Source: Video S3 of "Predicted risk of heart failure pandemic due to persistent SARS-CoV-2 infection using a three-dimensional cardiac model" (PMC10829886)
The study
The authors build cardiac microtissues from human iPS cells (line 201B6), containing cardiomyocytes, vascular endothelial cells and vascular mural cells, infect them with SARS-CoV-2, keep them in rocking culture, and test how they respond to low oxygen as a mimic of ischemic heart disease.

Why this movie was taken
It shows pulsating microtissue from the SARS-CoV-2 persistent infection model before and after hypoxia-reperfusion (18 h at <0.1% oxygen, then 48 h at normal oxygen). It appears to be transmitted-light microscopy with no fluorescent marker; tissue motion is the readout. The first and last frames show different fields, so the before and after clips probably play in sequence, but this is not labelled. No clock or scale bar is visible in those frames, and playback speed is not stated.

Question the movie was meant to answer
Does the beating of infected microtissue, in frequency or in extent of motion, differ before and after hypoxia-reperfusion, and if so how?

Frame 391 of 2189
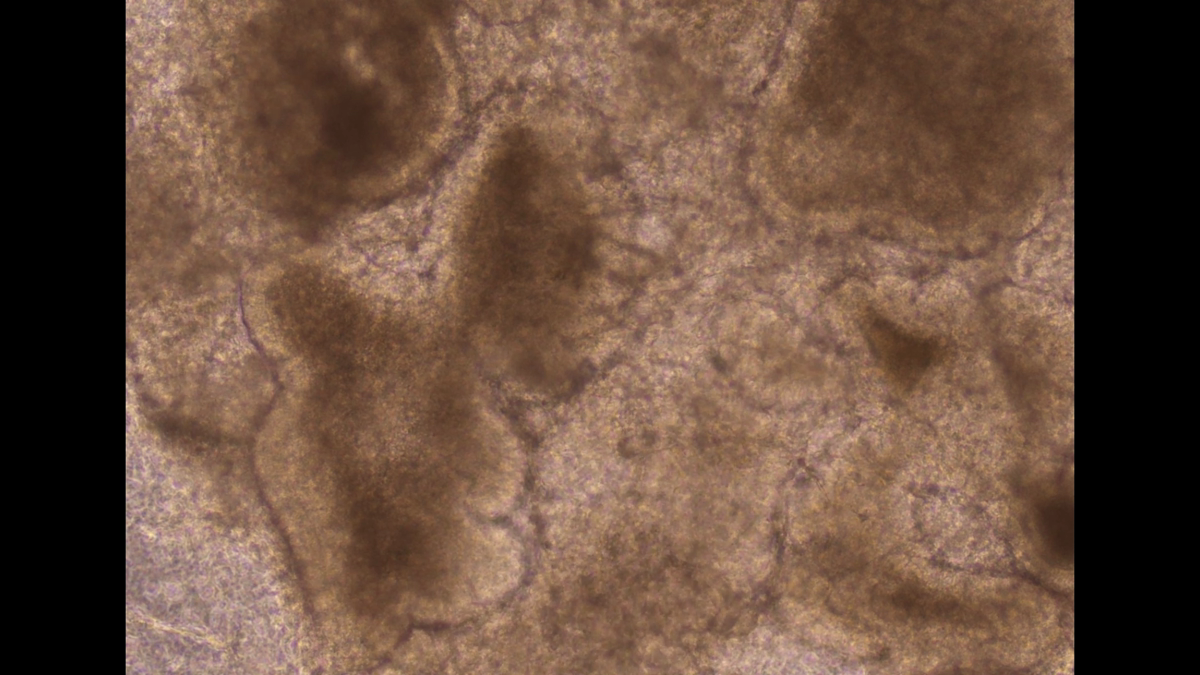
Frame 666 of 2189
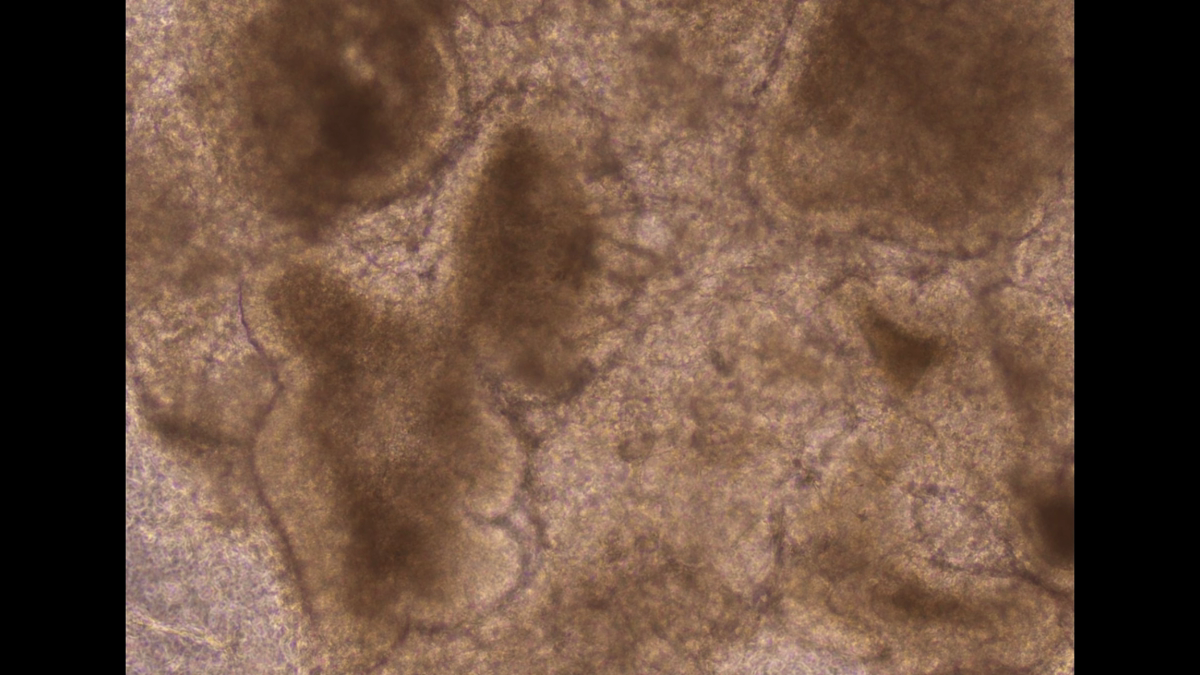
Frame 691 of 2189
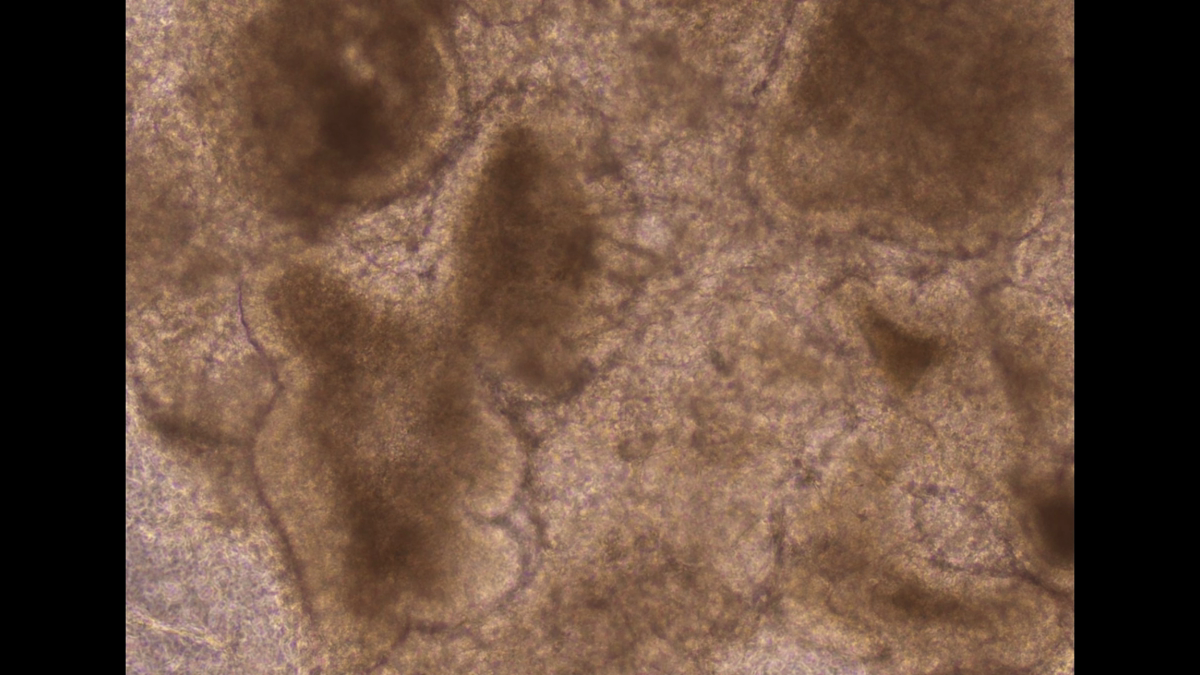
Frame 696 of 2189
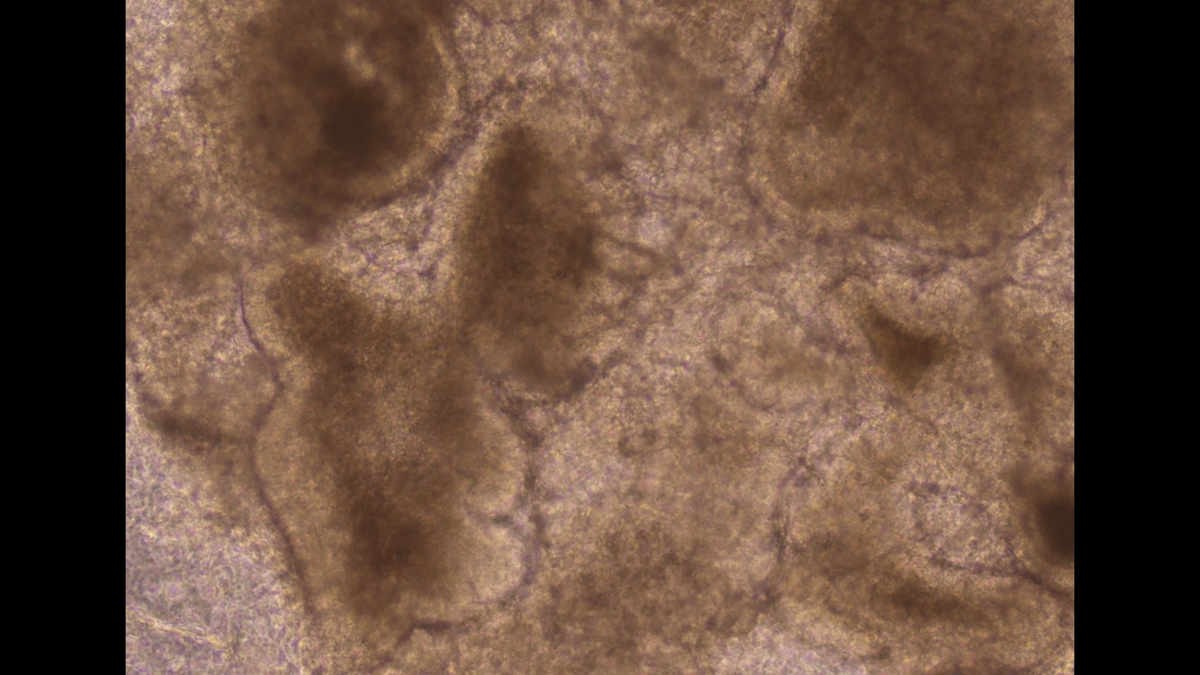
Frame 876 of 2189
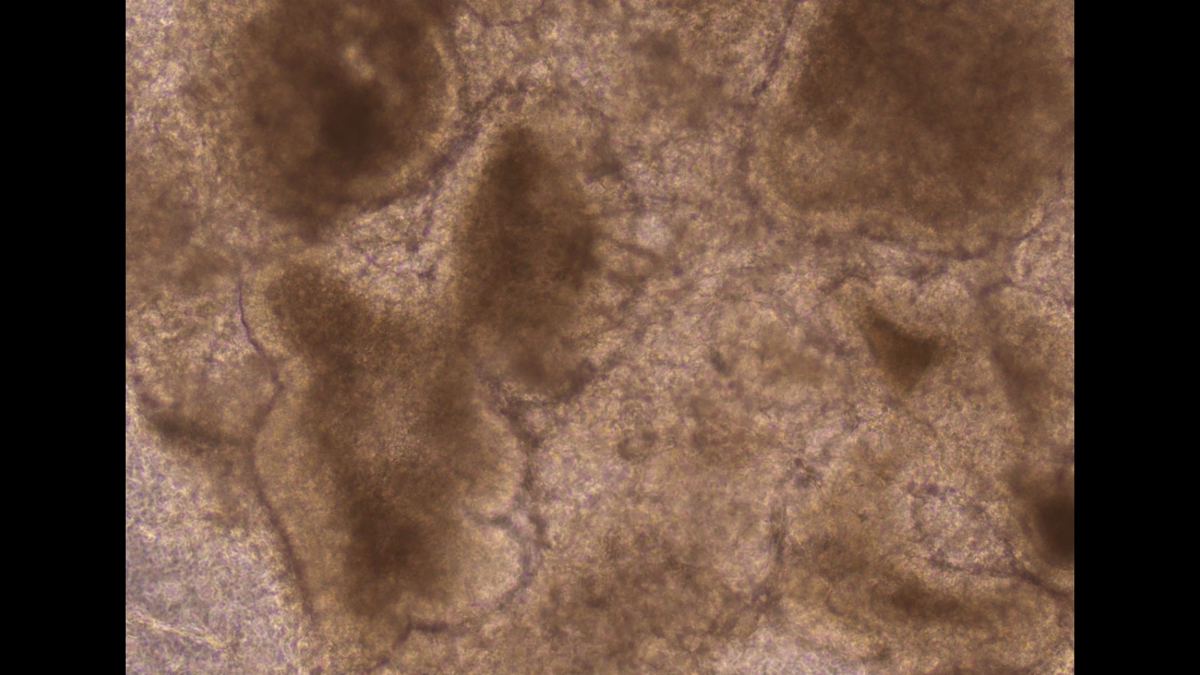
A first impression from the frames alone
Firing survives hypoxia-reperfusion while visible shortening falls to about a fifth. Frames and notes: five full beats before, at 132-184 frame intervals (mean 164), and seven twitches after, at 140-152 (mean 147), each moving tissue about a fifth as far. Known: automaticity needs few cells and little force, whereas shortening needs many intact sarcomeres and large calcium release. Inference: the injury lies downstream of firing, or contracting mass has been lost. The field changes between clips, so a geometry effect is not excluded.

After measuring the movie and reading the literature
Infected heart tissue beats on, but moves less
In one virus-infected heart tissue movie, the spot filmed after low oxygen and recovery beats about as often as a different spot filmed before, but moves about a fifth as far per beat; the paper already reports this trend, and the movie cannot show its cause.

The tests that would settle the cause cannot be run here: no region is filmed both before and after, there is one infected field per state, and there is no voltage, calcium or force record.

What is seen is solid. Before treatment 5 of 5 beats move the field by about 2.1 px; after hypoxia and reperfusion 7 of 7 beats move another field by about 0.40 px, a ratio of 0.19. Quiet frames give 0.02-0.03 px, and a known shift is recovered. None of 486 blocks after treatment reaches the baseline median, though 428 twitch above noise, and dark tissue alone gives 0.16. Beats come every 132-188 frames before and 140-152 after, if both clips play at the same speed.

Several measurements weaken the headline. Local deformation, with rigid drag removed, falls only to about a third. The quietest baseline patch moves as much as the liveliest later patch, 1.04 px. In the uninfected movie, displacement is kept and beating speeds up about fivefold, yet deformation also falls about threefold. Both movies change field, so the choice of patch matters and the fall cannot be sized as injury.

The source paper already reports the trend, citing this movie: no increase in frequency and further deterioration of contraction. Figure 2A shows unchanged rate and Figure 2B a fall of the pulsatile index to about 0.45, with the lowest tissue near 0.1. As that index is computed from rate and pixel change, less motion per beat is already implied. The movie's product, about 0.21, sits inside the plotted spread. The plot is less decisive than the text: as I read its brackets, infected hypoxic tissue differs from uninfected hypoxic tissue (p=0.006) but not from infected normoxic tissue (p=0.657). Viral titre rises equally with or without hypoxia and cytokines do not rise in the infected hypoxic group.

The first reader's inference, injury downstream of firing or loss of contracting mass, is untested. Motion shows that excitation occurred, not that it was normal or how many cells answered. Cell-level failure, fewer contracting cells and a quieter patch all fit.

The split is familiar elsewhere: spike epitope under hypoxia-reoxygenation lowered amplitude 2.4-fold in rat cardiomyocytes with little change in frequency, and infection disorganises myofibrils in human iPS cardiomyocytes.

Verdict: a sound observation on one pair of fields, already in its paper, mechanism open, interest low.

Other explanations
1) Field, geometry or focus difference explains most of the fall: about 40%. For: different field and focus; baseline windows themselves span 1.04-3.95 px; mock strain falls threefold across its own change of field. Against: no post window exceeds the quietest baseline one; paper's tissue-level index also falls on average, though it is pixel-based and may share the field choice. 2) Fewer contracting cells or a passive mass in view: a subset of real weakening, about 20%, untested; 428 of 486 blocks move above noise, but many may be pulled passively. 3) Failure inside each cell (small calcium release, damaged sarcomeres): a subset, about 20%, untested. 4) Different scale or playback speed: about 5%; no bar or clock; texture check inconclusive. Playback would change intervals, not displacement. 5) Noise or compression: excluded.

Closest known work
Nearest: PMC10829886 (source, opened), same experiment and same result; left over is only the split of its index into rate and motion per beat for one field pair. PMC10705973 (opened): rat cardiomyocytes, spike RBD epitope with hypoxia-reoxygenation; amplitude down 2.4-fold, frequency little changed (4.09 to 3.88); differs in epitope not virus, species, and treated-against-untreated design. PMC8791272 (opened): infected human iPS cardiomyocytes with disorganised myofibrils, lower contractile-gene mRNA, reduced and erratic beating; no hypoxia, and beating slows. PMC13402417 (opened): states that force falls after ischemia-reperfusion through myofilament and sarcomere damage; paced, no virus. PMC9499466 (opened): intermittent hypoxia lowers beat rate; differs. PMC7565486 (opened by keyword only, no passage returned; opening seen): hypoxia-reoxygenation with force readout; not used as evidence.

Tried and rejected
Noise or compression as source of the small beats: rejected. Bright background diluting the post average: rejected, dark tissue gives 0.16. Rigid drag as sole cause: rejected, strain falls too, but only to a third. Texture as magnification check: inconclusive. Single-reference traces of the second clip: spoiled by drift, replaced by per-beat references. One script gave no output, rerun lighter. Briefer twitch (13-18 to 9-12 frames) and steadier rhythm as findings: not pursued, one field each; mock twitch went the other way, 13 to 21-22 frames.

